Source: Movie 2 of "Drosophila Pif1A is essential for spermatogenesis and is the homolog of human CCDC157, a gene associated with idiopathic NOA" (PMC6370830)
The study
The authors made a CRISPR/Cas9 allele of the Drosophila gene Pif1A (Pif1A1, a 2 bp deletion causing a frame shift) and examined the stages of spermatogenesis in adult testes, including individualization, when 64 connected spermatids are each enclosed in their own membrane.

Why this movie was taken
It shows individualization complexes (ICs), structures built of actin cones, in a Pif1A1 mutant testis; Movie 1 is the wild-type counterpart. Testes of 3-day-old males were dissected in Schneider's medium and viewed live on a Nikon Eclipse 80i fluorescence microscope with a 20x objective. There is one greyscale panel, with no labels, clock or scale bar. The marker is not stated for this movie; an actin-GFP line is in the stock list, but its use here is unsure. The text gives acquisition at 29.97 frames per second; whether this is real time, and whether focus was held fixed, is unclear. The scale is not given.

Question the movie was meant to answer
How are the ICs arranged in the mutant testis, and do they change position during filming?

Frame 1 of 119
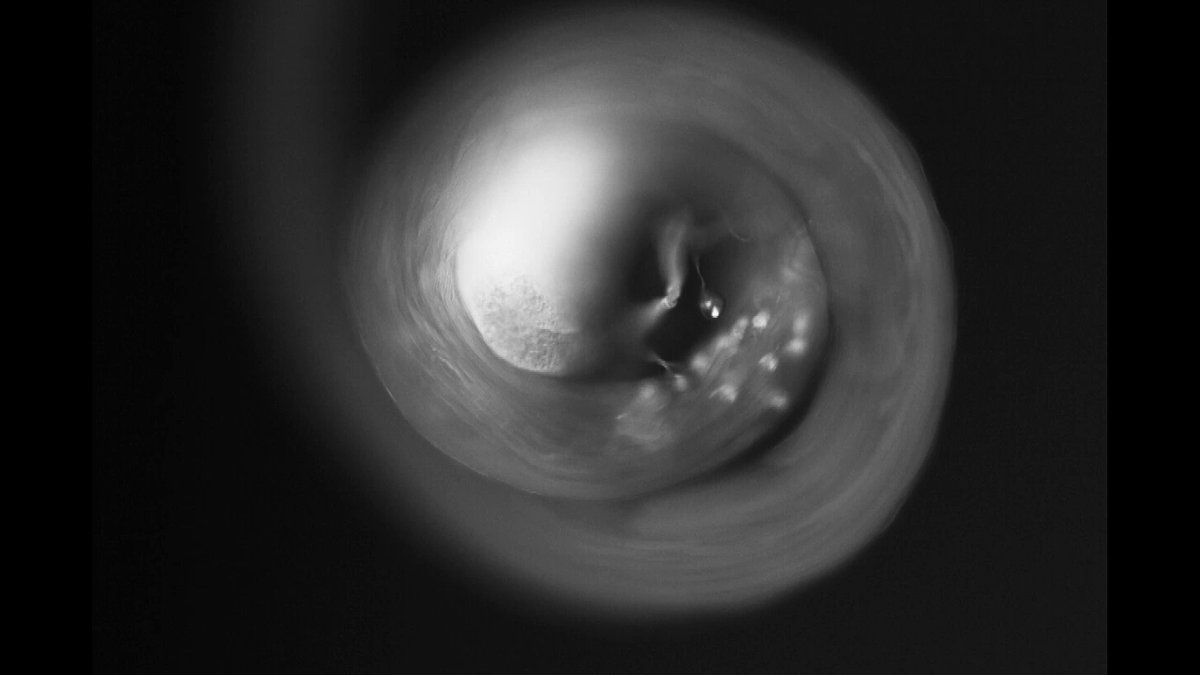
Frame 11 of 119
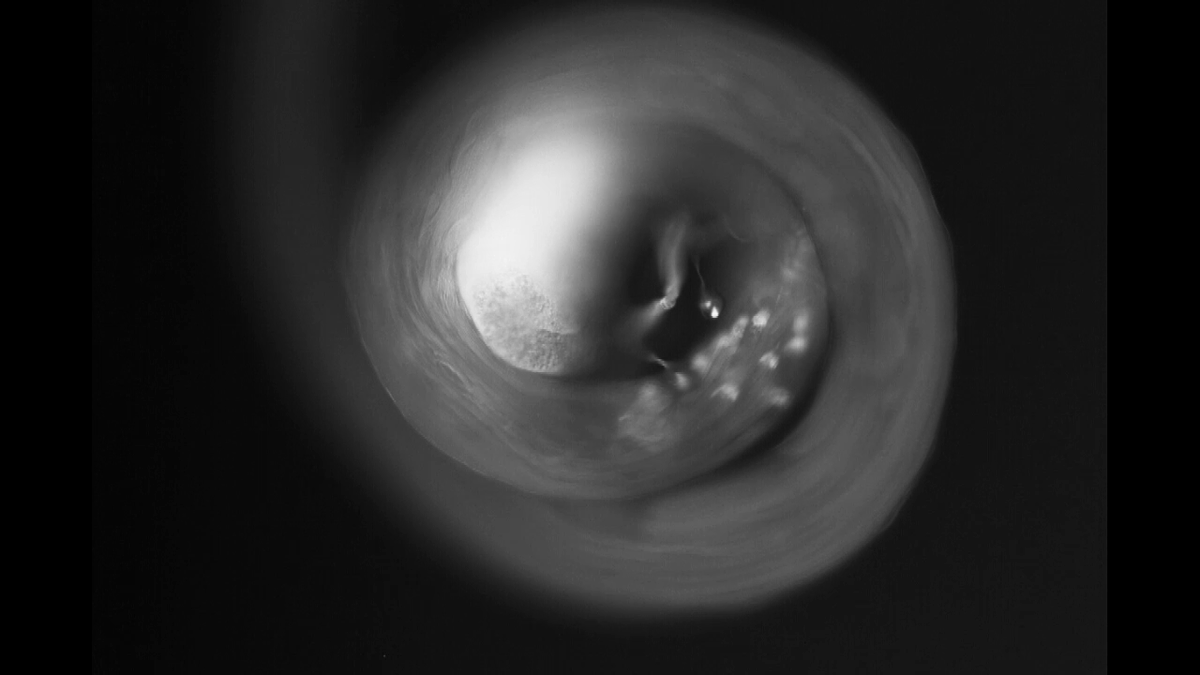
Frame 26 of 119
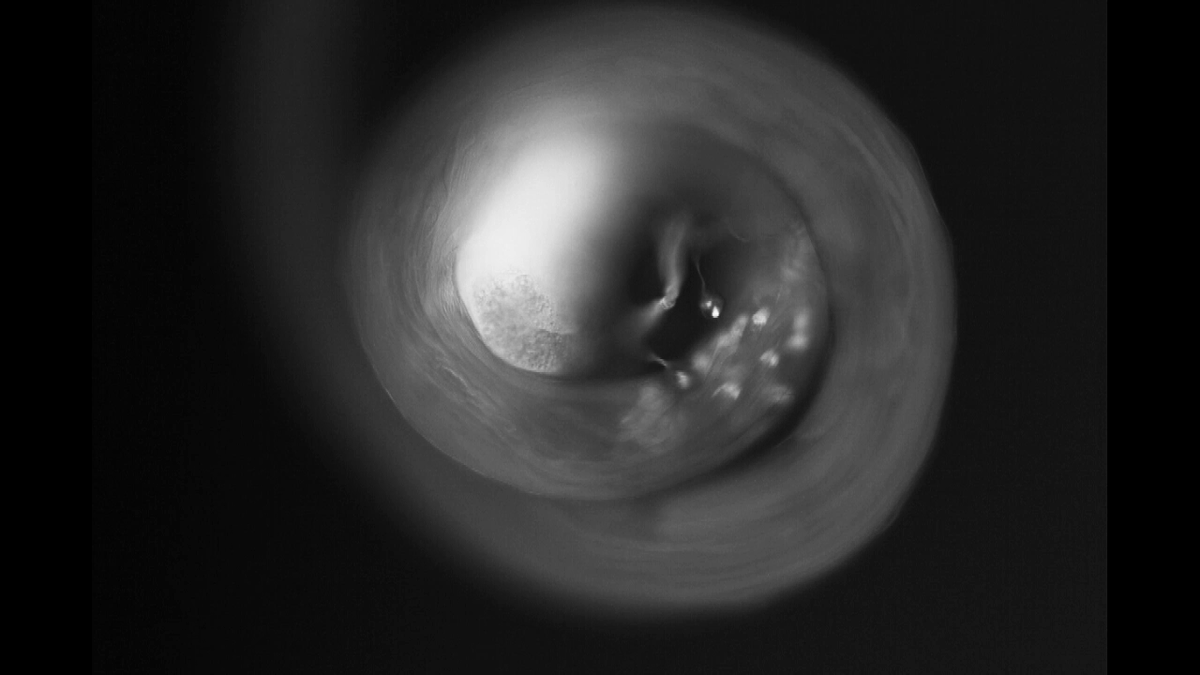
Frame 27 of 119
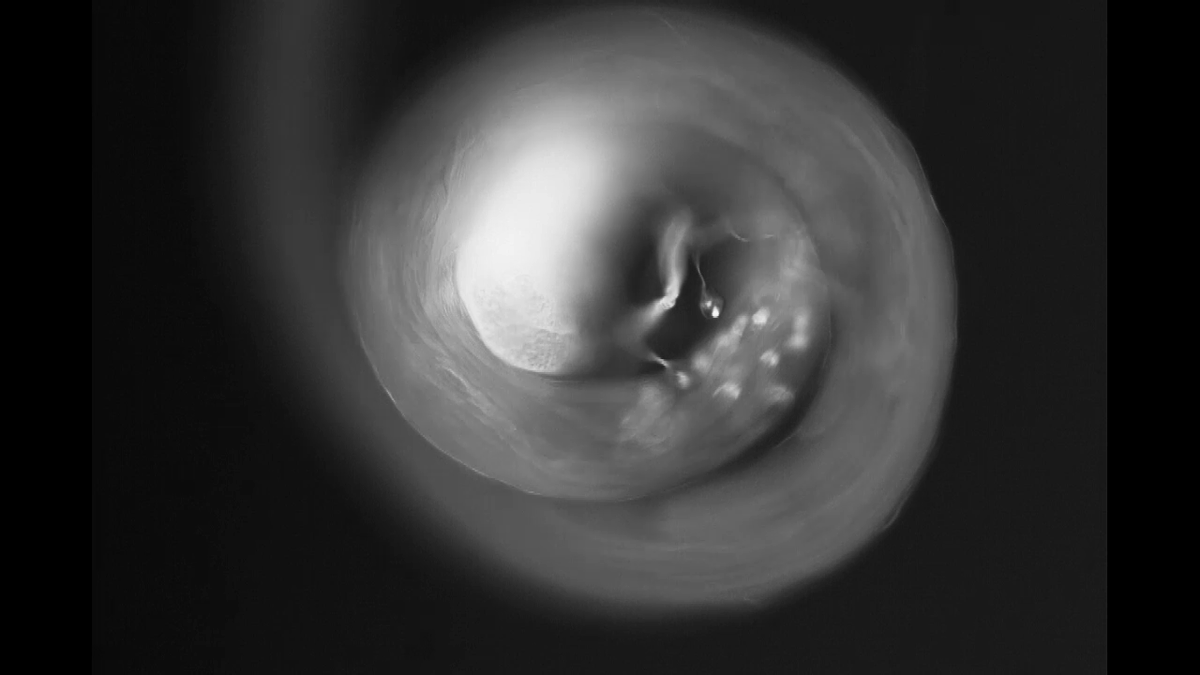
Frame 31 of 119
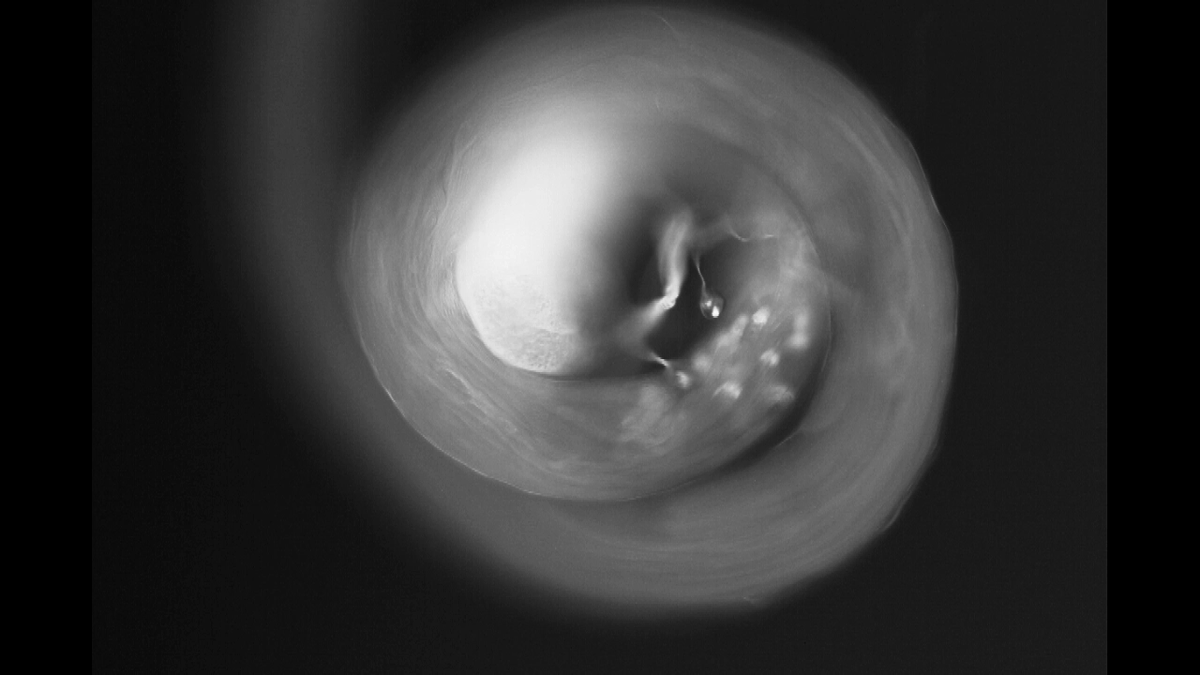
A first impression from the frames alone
One-way lengthwise slide that is larger upstream than at the candidate ICs, with no recoil. Frames show streaks in both coils moving the same way along the tube, slowing to near rest by about frame 90 and not turning back. The candidate ICs lie downstream and move much less. Contents moving in faster than they move on must pack, thicken, shift in depth, or shear past a slower layer, yet the outline does not visibly widen. Testis muscle is known to be capable of peristalsis. It is an inference that this is one squeeze pushing cysts against a resisting basal end. Whether mutant contents, with unreleased spermatids, resist more than wild type is a guess that one testis cannot test.

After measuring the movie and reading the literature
Testis contents slide, but the basal end stays
In one dissected mutant fly testis the bundles of developing sperm slide once along the coiled tube toward its inner end and nearly stop, while the bright spots at that end barely move, most likely because muscle action or settling of the organ shifts the contents while that end is held.

No tool here could test the cause: the files have no muscle marker, blocker, depth series, scale or matched wild-type coil. What follows is one testis.

The developing sperm do slide along the tube. Unwrapping the coil gives slanted streaks that straighten with time. All 35 reliable windows of 42 moved toward the inner end. Upstream, 27 of 28 moved more than 30 px, with a median near 44; near the base only 1 of 7 did, with a median near 18. The 11 compact bright spots at the inner end moved 2-10 px and two bodies in the central hole 1-2 px, so this is not stage drift. Motion falls from about 13 px per 19 frames to under 1 px after about frame 85. None of 35 windows turned back, though 22 crept on by more than 2 px after frame 91. Brightness jumps at frames 27 and 45 do not interrupt the motion.

So the observation stands, with corrections: the fall-off is gradual, rest is not complete, and the tube's apparent width does change, narrowing at one upstream place and widening by 7-16 px near the base, with focus as a possible contributor.

The cause is uncertain. Testes in culture medium are known to show strong muscle peristalsis, and cysts at the base move extensively. These testes were in Schneider's medium. Muscle-driven movement is therefore ordinary and slightly favoured. But a squeeze passing from apical to basal is not supported: no travelling constriction was seen, and the basal stretches reached half of their shift slightly earlier than upstream ones. Relaxation or settling after dissection explains the same decay almost as well.

Why the inner end stays is inference. Spermatid heads lie there in fixed mutant testes, and head cyst cells are reported to hold such bundles (abstract only). Tilt or depth shear could contribute. The wild-type movie has no window with 10 px or more among 14 reliable ones, but 8 of 8 in one limb moved together by 1-10 px. Its view differs, so resistance by mutant contents stays untested.

One practical point follows. The small spot shifts broadly follow the slide, so they are probably passive; residual IC movement should not be read from this movie without subtracting it. This agrees with the paper's view that mutant ICs hardly progress. The slide itself was not mentioned in the passages, figures and supplements examined. A longer recording with a muscle reporter, with and without a contraction blocker in both genotypes, would decide.

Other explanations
1. Passive settling or elastic relaxation after dissection and mounting (about 0.38). For: one decaying movement from the start, no repeat, wrinkled inner-left sheath, shifting bright body; smaller coherent movement in wild type too. Against: nothing decisive. 
2. Stage drift, refocus or tilt as the main cause (about 0.05). Against: central-hole bodies moved 1-2 px and the displacement turns with the tube round the loop. Slow refocus may affect widths, and tilt may shorten projected motion near the base. 
3. Extra resistance from mutant contents (about 0.05). For: empty mutant seminal vesicle. Against: one testis, no matched control. 
4. Active IC or cyst migration (about 0.02). Against: the streaks move together and the small spot shifts broadly follow them.

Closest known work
Nearest, opened: PMC8689351. Same: intact testis ex vivo, media-dependent peristalsis of the muscle layer, extensive cyst movement at the base. Differs, in the passages read: no displacement map along the tube. Left as new: only the measured gradient, about 44 px upstream to 2-10 px at the spots, in one mutant testis. 
PMC4725342 (opened): origin of the smooth-like testis muscle; no contraction data in passages read. 
PMC5769643 (opened): muscle shapes the testis; without it spermatids still form; no slide. 
PMC8950383 (opened): Pif1A cones form but fail to move; no live slide in passages read. 
PMC7840184 (not opened, abstract): mouse peritubular contraction moves sperm. 
PMC2683793 (not opened, abstract): head cyst cell holds spermatids in a tight bundle; a lead for anchorage only.

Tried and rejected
Dense flow gave direction, but its largest arrows (about 80 px, lower right) lie on a shadow edge and were not used. Seven of 42 windows were dropped for return error or weak match. Inner-edge bands mix in shadow edges, and windows at s=420 and 820 disagree with neighbours. A splice was tested: brightness jumps, motion continues. A progressive apical-to-basal squeeze was tested by half-times and not supported. My earlier statement that wild type has no common slide was too strong and is narrowed. Speed in micrometres was not calculated: scale and interval unknown, no container data.

